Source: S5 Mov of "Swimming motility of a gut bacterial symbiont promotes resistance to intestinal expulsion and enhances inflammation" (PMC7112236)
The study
The authors colonise germ-free zebrafish larvae with a zebrafish gut Vibrio, alter its motility or chemotaxis genes, and follow the bacteria in live fish by light sheet microscopy.

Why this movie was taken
It tests an inducible switch in bacteria already settled in the gut. The strain, Vibrio motLOF ("mot-lof"), carries a CRISPRi switch targeting the flagellar motor genes pomAB. Anhydrotetracycline (aTc), added to the medium at time zero, induces it. All bacteria express dTomato (magenta); GFP (green) is made together with dCas9 and reports that the switch is on. Host tissue can autofluoresce. The montage shows, in turn, two time-lapse examples (maximum projections through the full intestinal volume, clock in hours, scale bar 200 µm), a 3D rendering from the second example (dTomato only, bar 50 µm), and a greyscale real-time movie about 16 h after induction (dTomato only, clock in seconds, bar 50 µm). The time-lapse frame interval is not stated.

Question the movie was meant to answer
After the switch is induced, what happens to the bacteria's reporter signal, arrangement, position in the gut and movement?

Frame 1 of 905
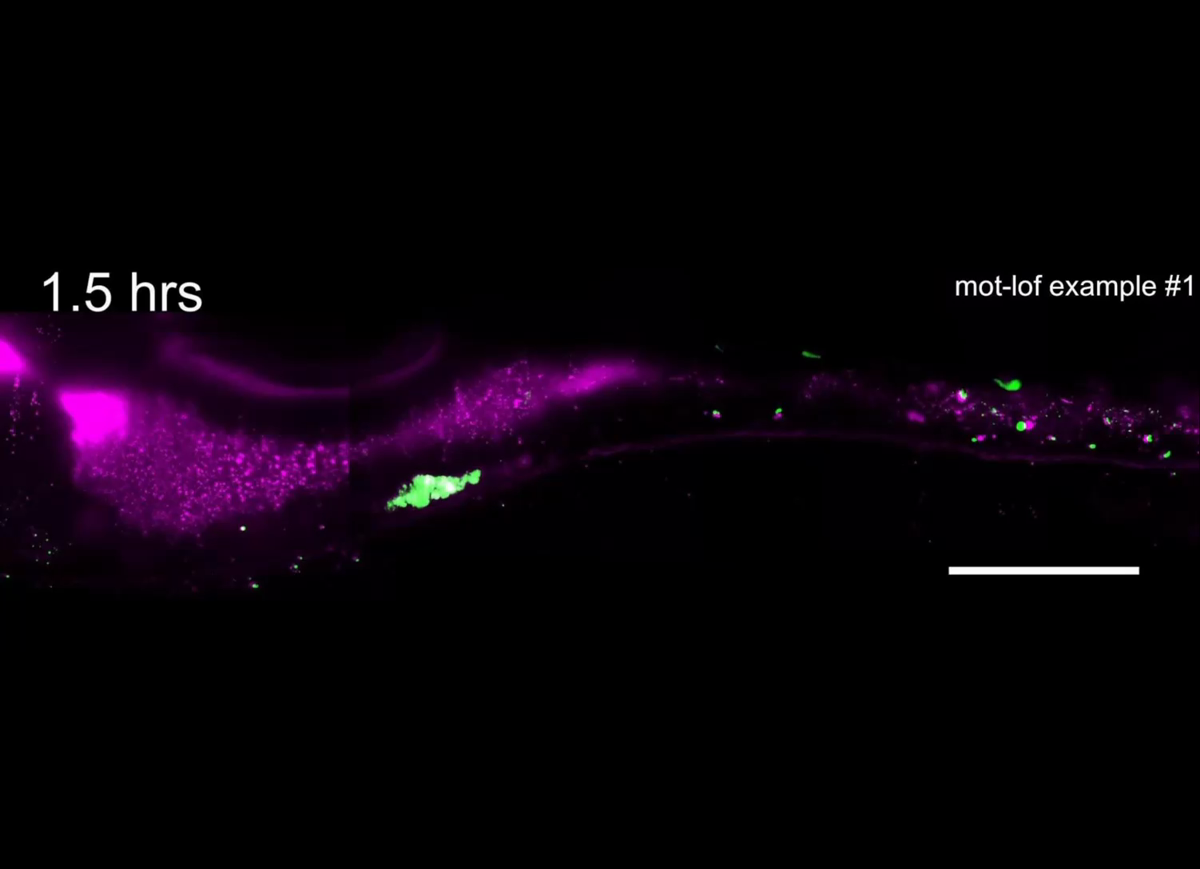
The system is a one-species gut community: a zebrafish Vibrio settled in the intestine of a larva that was otherwise germ-free. Gut contractions push the lumen's contents toward the vent, and bacteria that swim can hold their place against that flow. In Vibrio, PomA and PomB form the sodium-driven stator that turns the flagellum. The switch uses dCas9 to block new pomAB transcription without altering the gene. Stators already built should persist until they are turned over or diluted by division, so motility should fade gradually. The experiment asks whether an established population needs continued swimming to stay where it is.

At 1.5 h after aTc, the population still looks like a swimmer's. dTomato-labelled bacteria fill the anterior bulb beneath the swim bladder, densest at its front end, with many separate points behind that probably are single cells or small groups. They thin out toward the midgut. These bacteria show almost no GFP, so little dCas9 has yet accumulated. The intense GFP-channel patch ventral to the gut, and probably many of the scattered spots farther back, are more likely host autofluorescence than induced bacteria. Swimming itself cannot be judged from a single projection.

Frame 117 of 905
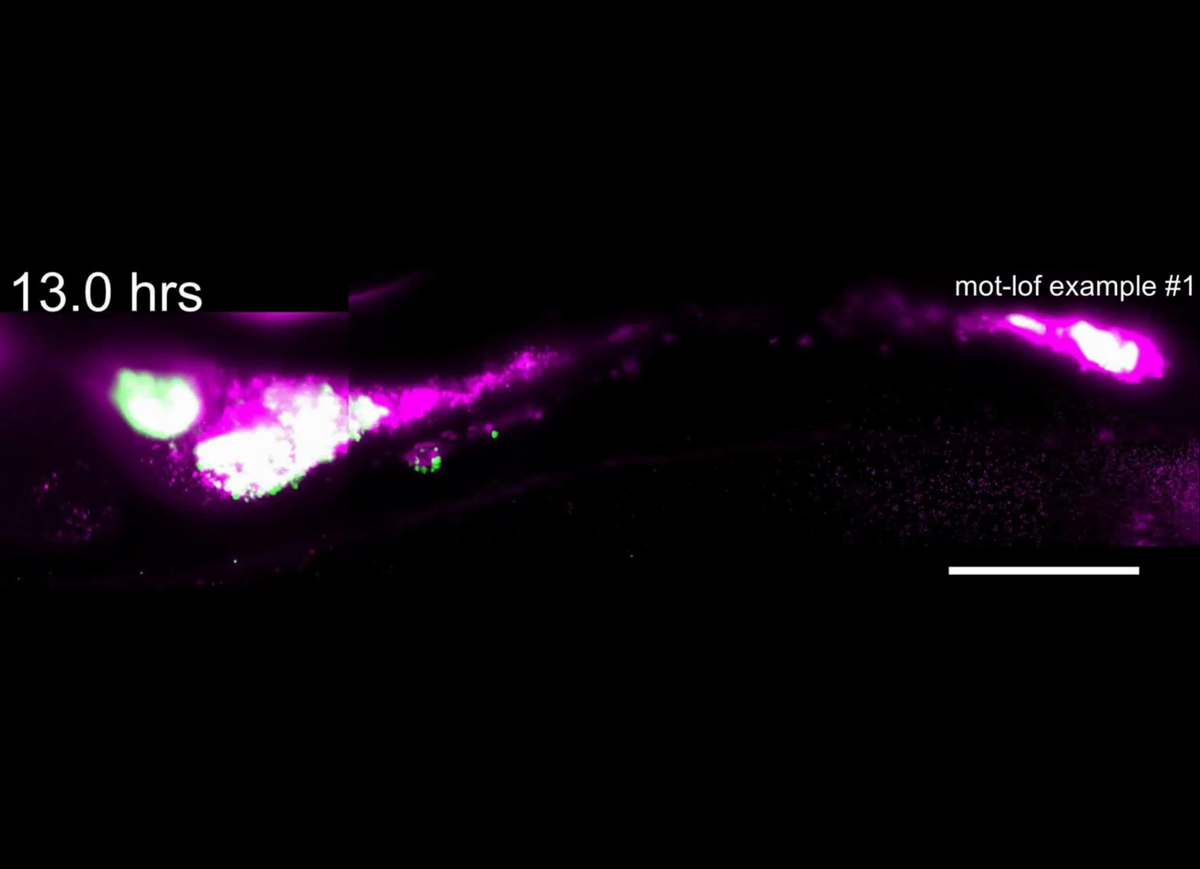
The switch has come on across much of the population, and a largely dispersed community has become packed aggregates. GFP first overlaps dTomato in the strand leaving the bulb, faintly at 3.5 h and clearly by 4.5 h. It then appears in the dense cluster at the front of the bulb at 5.5 h, brightens there to about 10 h, and marks most of the large bulb aggregate by 13 h. The lag fits the time needed to make dCas9 and mature GFP.

Retention falters over the same hours. Separate specks in the bulb fall to less than half by 2.5 h and are nearly gone at 4.5 h and again at 7 h, while elongated masses appear progressively farther down the midgut, probably carried by gut contractions. From about 3.5 h a speckled dTomato-positive field also spreads beneath the posterior gut. These are probably bacteria expelled through the vent, since similar fields surround nonmotile Vibrio in the study's own time-lapse. Fading stators could explain the losses, although the first ones precede visible GFP.

Loss is not one-way, however. From 7.5 h the rear bulb refills, first with speckles and GFP-positive clumps, then a large aggregate. Regrowth from remaining bacteria or forward mixing of gut contents could do this. Clumping shows altered behaviour, but motility itself is not yet measured.

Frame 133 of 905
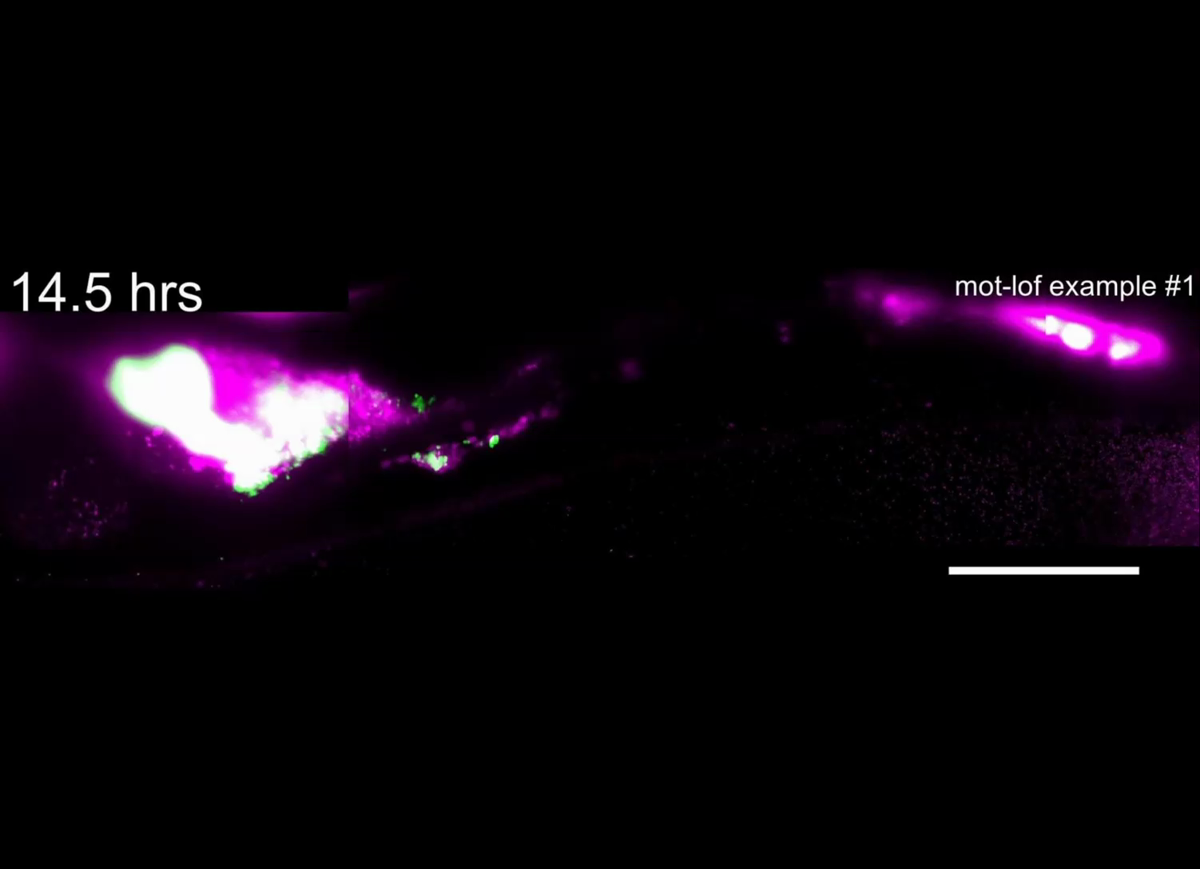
The induced bacteria are consolidating into fewer, larger masses rather than returning to a dispersed state. In the bulb, the rounded front mass enlarges and meets the larger aggregate behind it by 13.5 h, and from 14 h the two form one continuous GFP-positive body. Gut contractions probably push non-swimming clumps together, with growth adding bulk, although overlap in projection could exaggerate the join.

The stream of bacteria from the bulb toward the midgut, mostly GFP-low, breaks up and is largely gone by 14.5 h. Those cells may have been swept away or drawn back into the bulb. The aggregate's rear edge moves back and forth meanwhile, which favours gut mixing over steady expulsion.

The midgut mass stays in place, its GFP-bright core now in separate clumps, so clumping does not mean immediate loss. A GFP-low fringe persists around the bulb aggregate, suggesting uneven induction, though dTomato glare could contribute. With both signals near saturation, reporter level cannot be ranked within the masses.

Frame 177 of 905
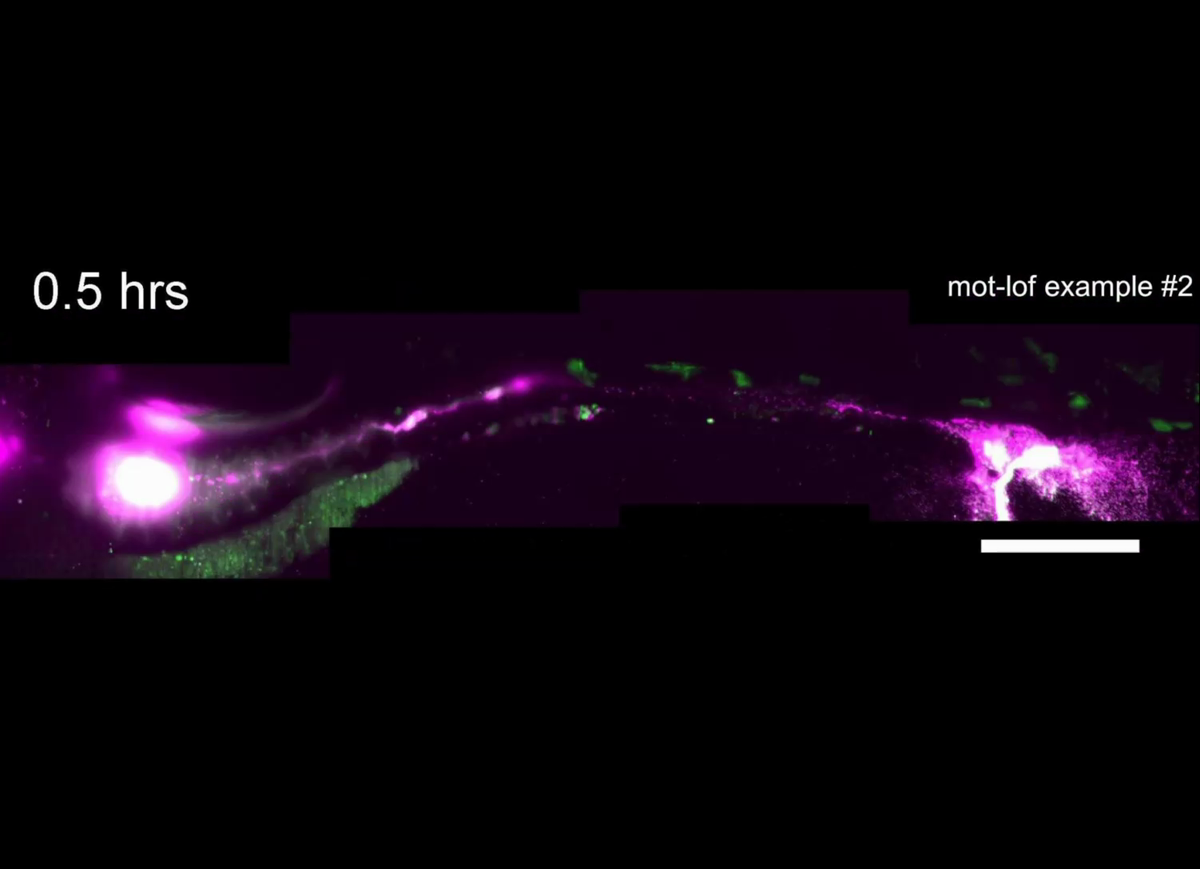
This is a second fish at 0.5 h, so it gives a new pre-response baseline, not a continuation of the 14.5 h state. Its Vibrio are concentrated at the front of the bulb as a dense, smooth-edged mass, with a thin, broken strand along the lumen into the midgut. Wild-type Vibrio in the study's own time-lapse hold the same position as a stable mass of motile cells too dense to resolve, so density alone does not mean aggregation.

The mass already saturates both channels, too early for newly made, matured GFP. Leaky expression, dTomato bleed-through or autofluorescence could explain it, so overlap in very bright masses is weaker evidence of induction than I implied; a rise from a low baseline, as in the first fish, is more persuasive.

GFP-only signal again lies ventral to the gut, supporting host autofluorescence, probably yolk. The bright branches and speckled cloud near the vent are probably bacteria already shed. Wild-type Vibrio have a similar bright clump and cloud there, so this exit is too early, and too common in swimmers, to blame on motility loss.

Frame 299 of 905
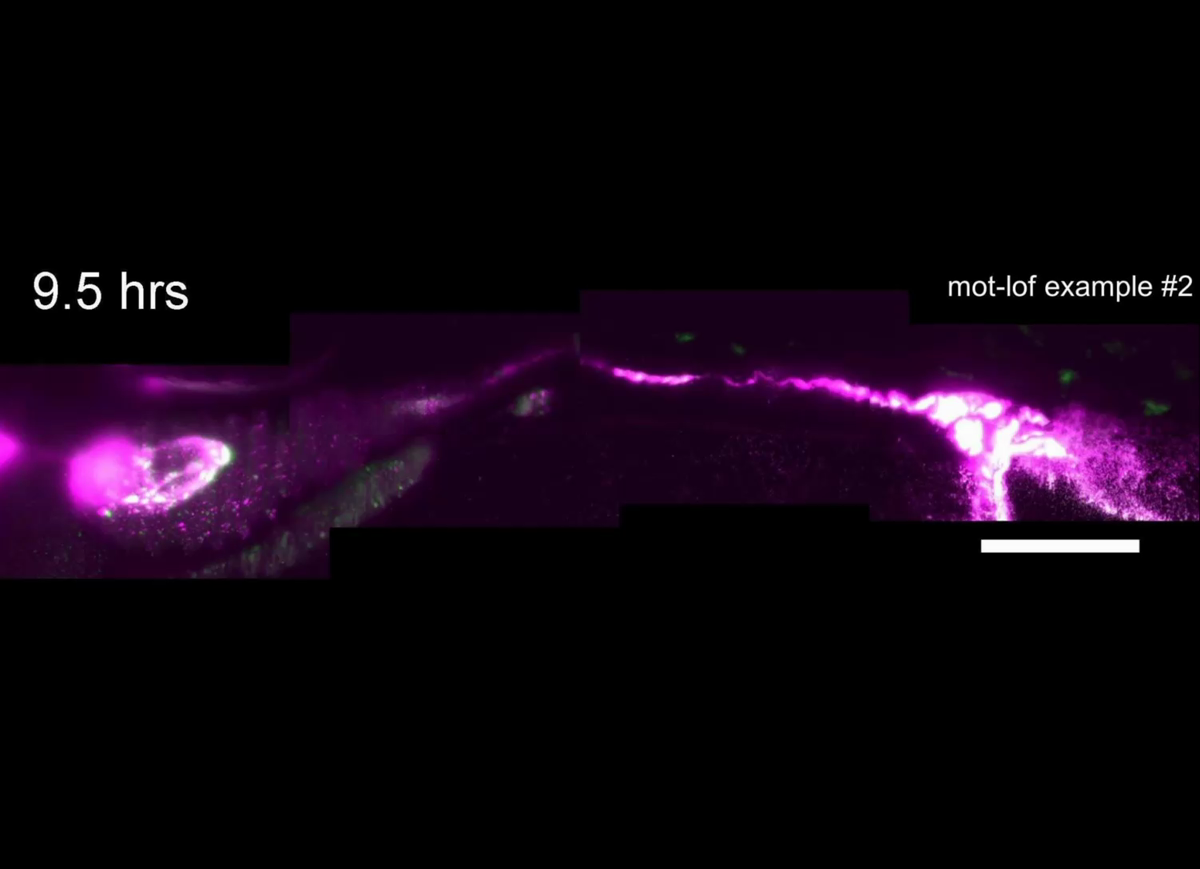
The second fish repeats the first one's sequence: Vibrio shift toward the vent and clump in the bulb. An early bolus is already in the posterior gut at 2 h and has joined the vent masses by 3 h. The strand thickens in the anterior midgut, detaches from the bulb by 3.5 h, carries GFP-bright patches, and by 6 h reaches the posterior midgut; by 7 h it runs into enlarged masses at the vent. Gut transport of weakening swimmers would explain this, although the first bolus is early for a switch effect and local growth may add to the rear.

In the bulb, a small protrusion grows from the rear of the smooth front mass at 4 h and lengthens into a tapered aggregate by 6 h. From 6.5 h it has a bright rim around a dimmer core, and GFP spreads over most of it by 9.5 h; the bacteria may coat mucus or shed cells. dTomato-only specks around it come and go but are more numerous by 9.5 h, so some cells remain dispersed and apparently uninduced.

The front mass loses its saturating GFP-channel signal while the aggregate emerges from it. GFP-positive cells may have left with the aggregate, or the early overlap may have been a poor sign of induction; bleaching could contribute.

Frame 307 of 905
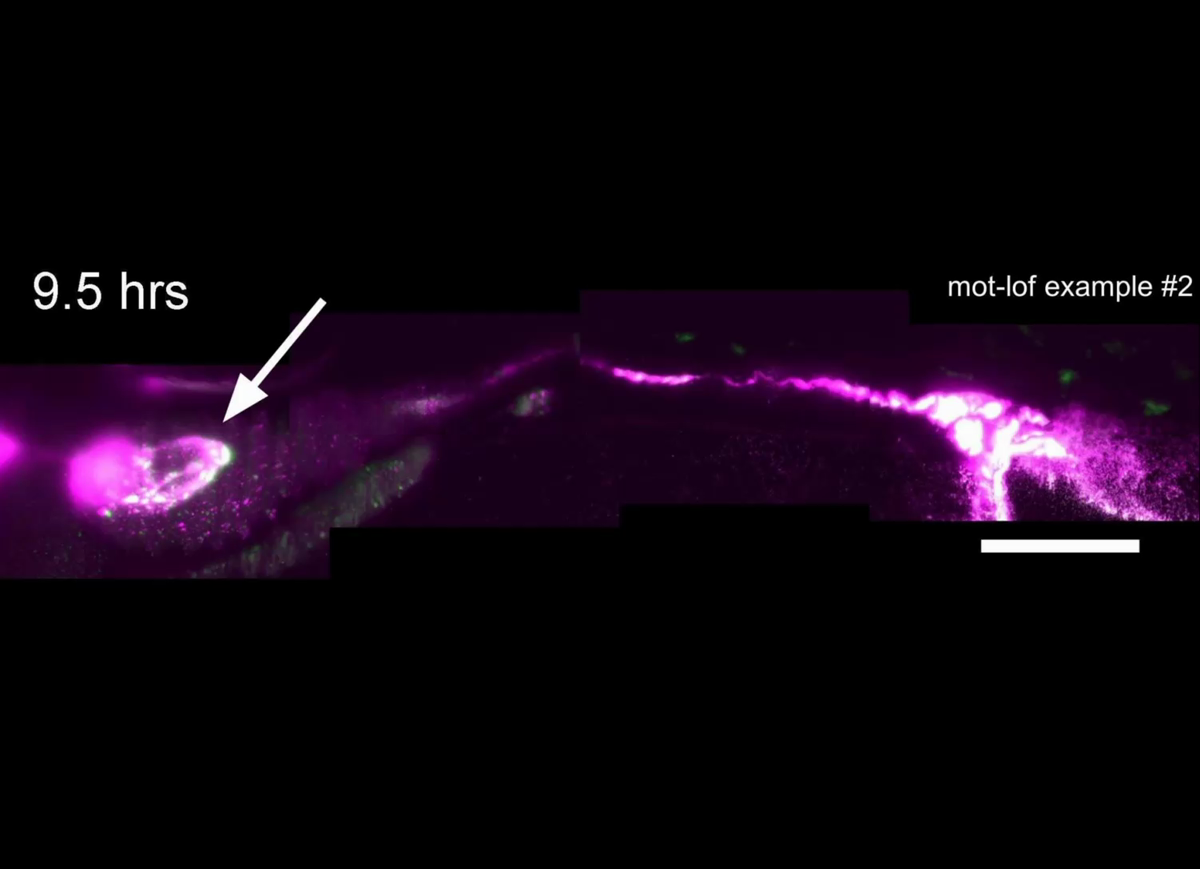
The gut community has not moved on: the clock still reads 9.5 h and the bacteria are unchanged, so the arrow added by the authors marks an existing state, not a new event. It singles out the induced aggregate behind the front mass of the bulb, whose GFP is clearest at its vent-facing tip.

One earlier reading needs adjusting: I suggested the bacteria coat a mucus or cell core, but a complete coat should look bright across its middle in a maximum projection. The dim centre, crossed by brighter strands, fits a ring, folded cord or partial coating of packed bacteria better. Mucus or shed cells could still hold it together, though neither is labelled.

The aggregate, roughly 130 µm long, sits among scattered dTomato-positive specks, so cohesive and dispersed bacteria share the bulb. Whether those specks still swim cannot be judged from this still.

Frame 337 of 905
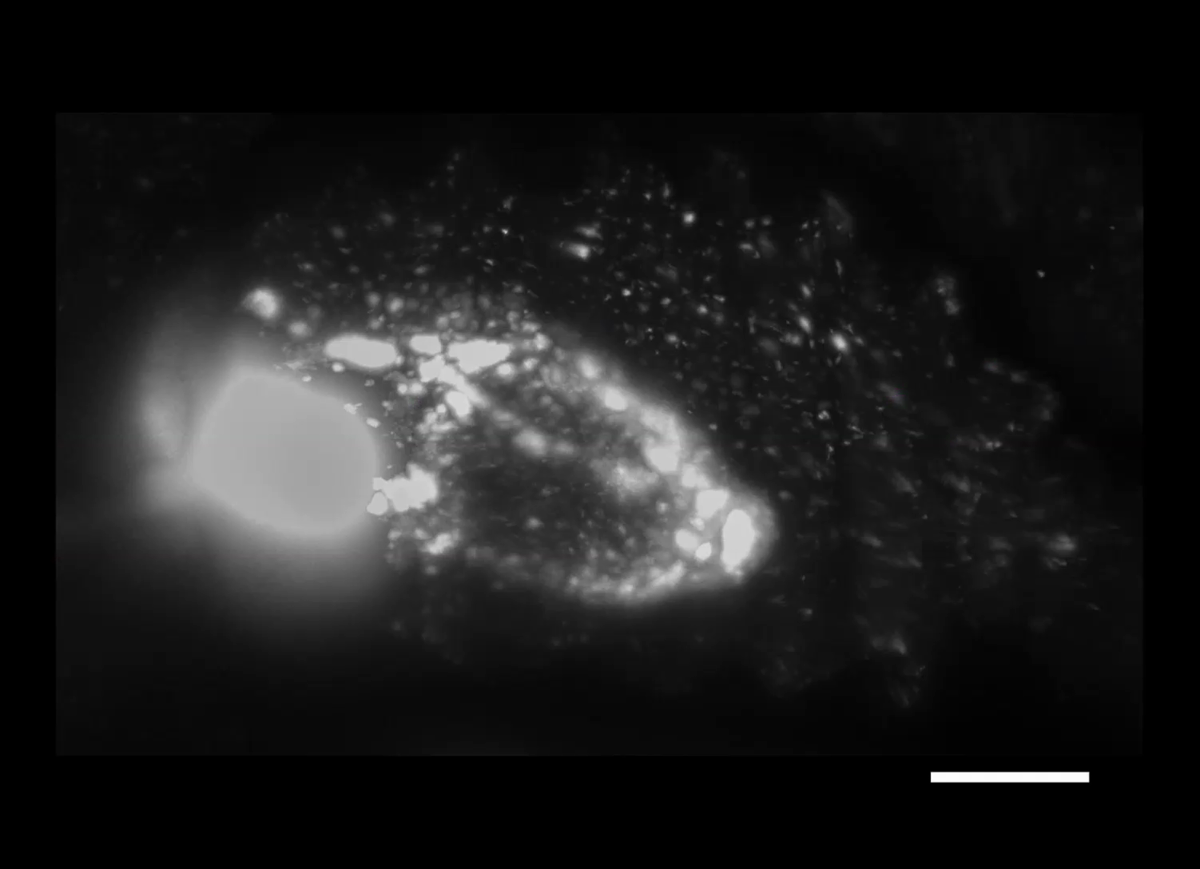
The induced aggregate is a composite, with many compact clumps of Vibrio gathered into one loose structure, rather than a single solid ball or continuous cord as I suggested. This dTomato rendering of the second fish's bulb enlarges that structure and gives no evidence of further change over time. Clumps up to roughly 20 µm long, each probably containing many cells, line its margin and crowd its vent-facing tip. Finer specks and a strand cross the dimmer interior, so bacteria are present there at lower density. Mucus or shed host material could hold the clumps together, and growth of daughter cells that no longer swim apart could enlarge them.

Around the aggregate, rod-like specks a few micrometres long fit single cells or pairs. They end along a scalloped boundary that probably follows the folded gut wall. Dispersed cells therefore persist, but with no GFP here their induction is unknown.

The smooth front mass shows no resolvable cells. That fits the very dense, motile front mass of wild-type Vibrio in the study's own movies, so it may be a remnant of the swimming population, although host signal could add to it.

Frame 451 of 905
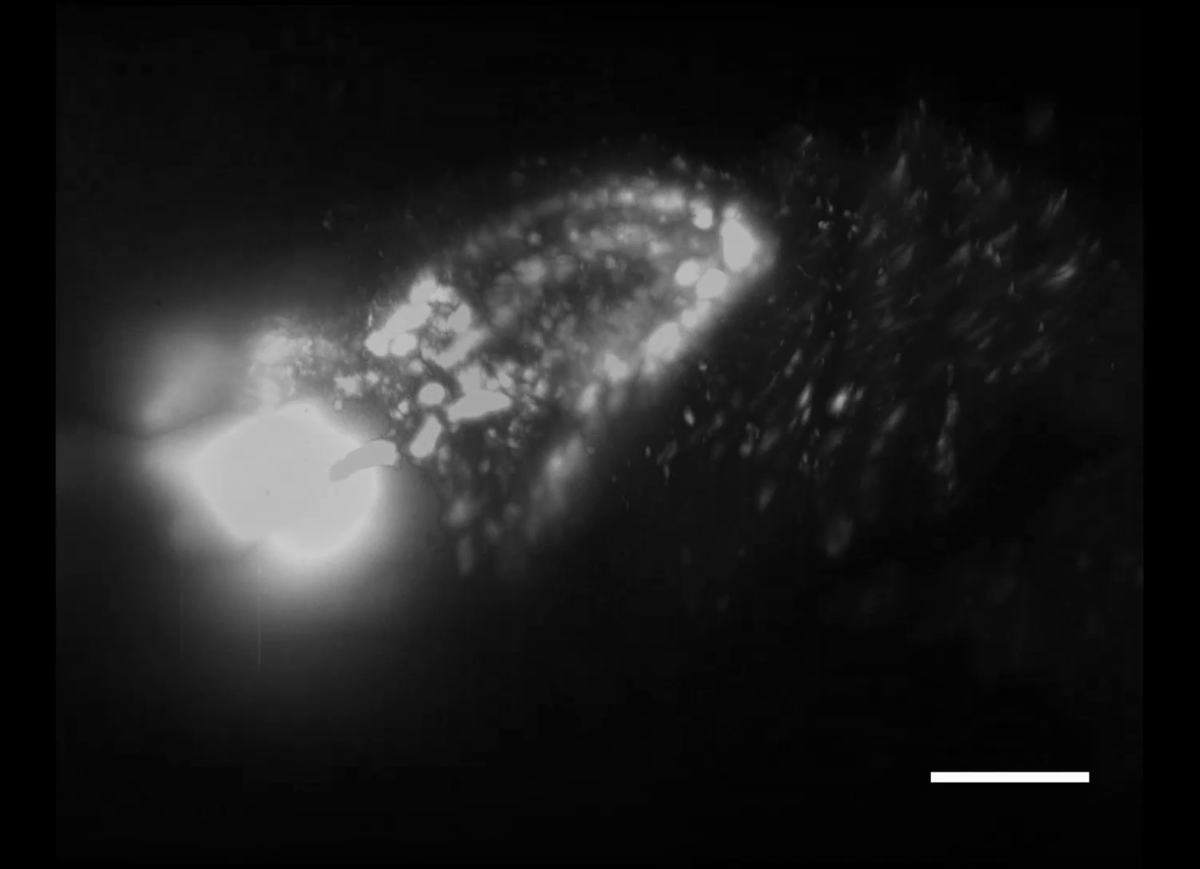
The induced community has not changed here: the 3D rendering of the second fish simply turns about the gut's long axis, so the shifting outlines are viewpoint, not bacterial movement. What it adds is architecture. Compact clumps keep their places relative to one another, at the vent-facing tip and at the front end. The dim interior seen face-on largely fills in when the aggregate is viewed edge-on, where it also looks flatter. That favours a flattened, basket-like or ring-shaped collection of clumps over a closed hollow shell. Mucus or host debris could still bind it.

Dispersed cells are not spread evenly around it. Edge-on, many form a curved band along one side and beyond the tip, probably in the lumen left between aggregate and gut wall. The smooth front mass sits off to one side as a separate body. The specks' aligned streaks in oblique views probably reflect poorer depth resolution, not cells oriented by flow.

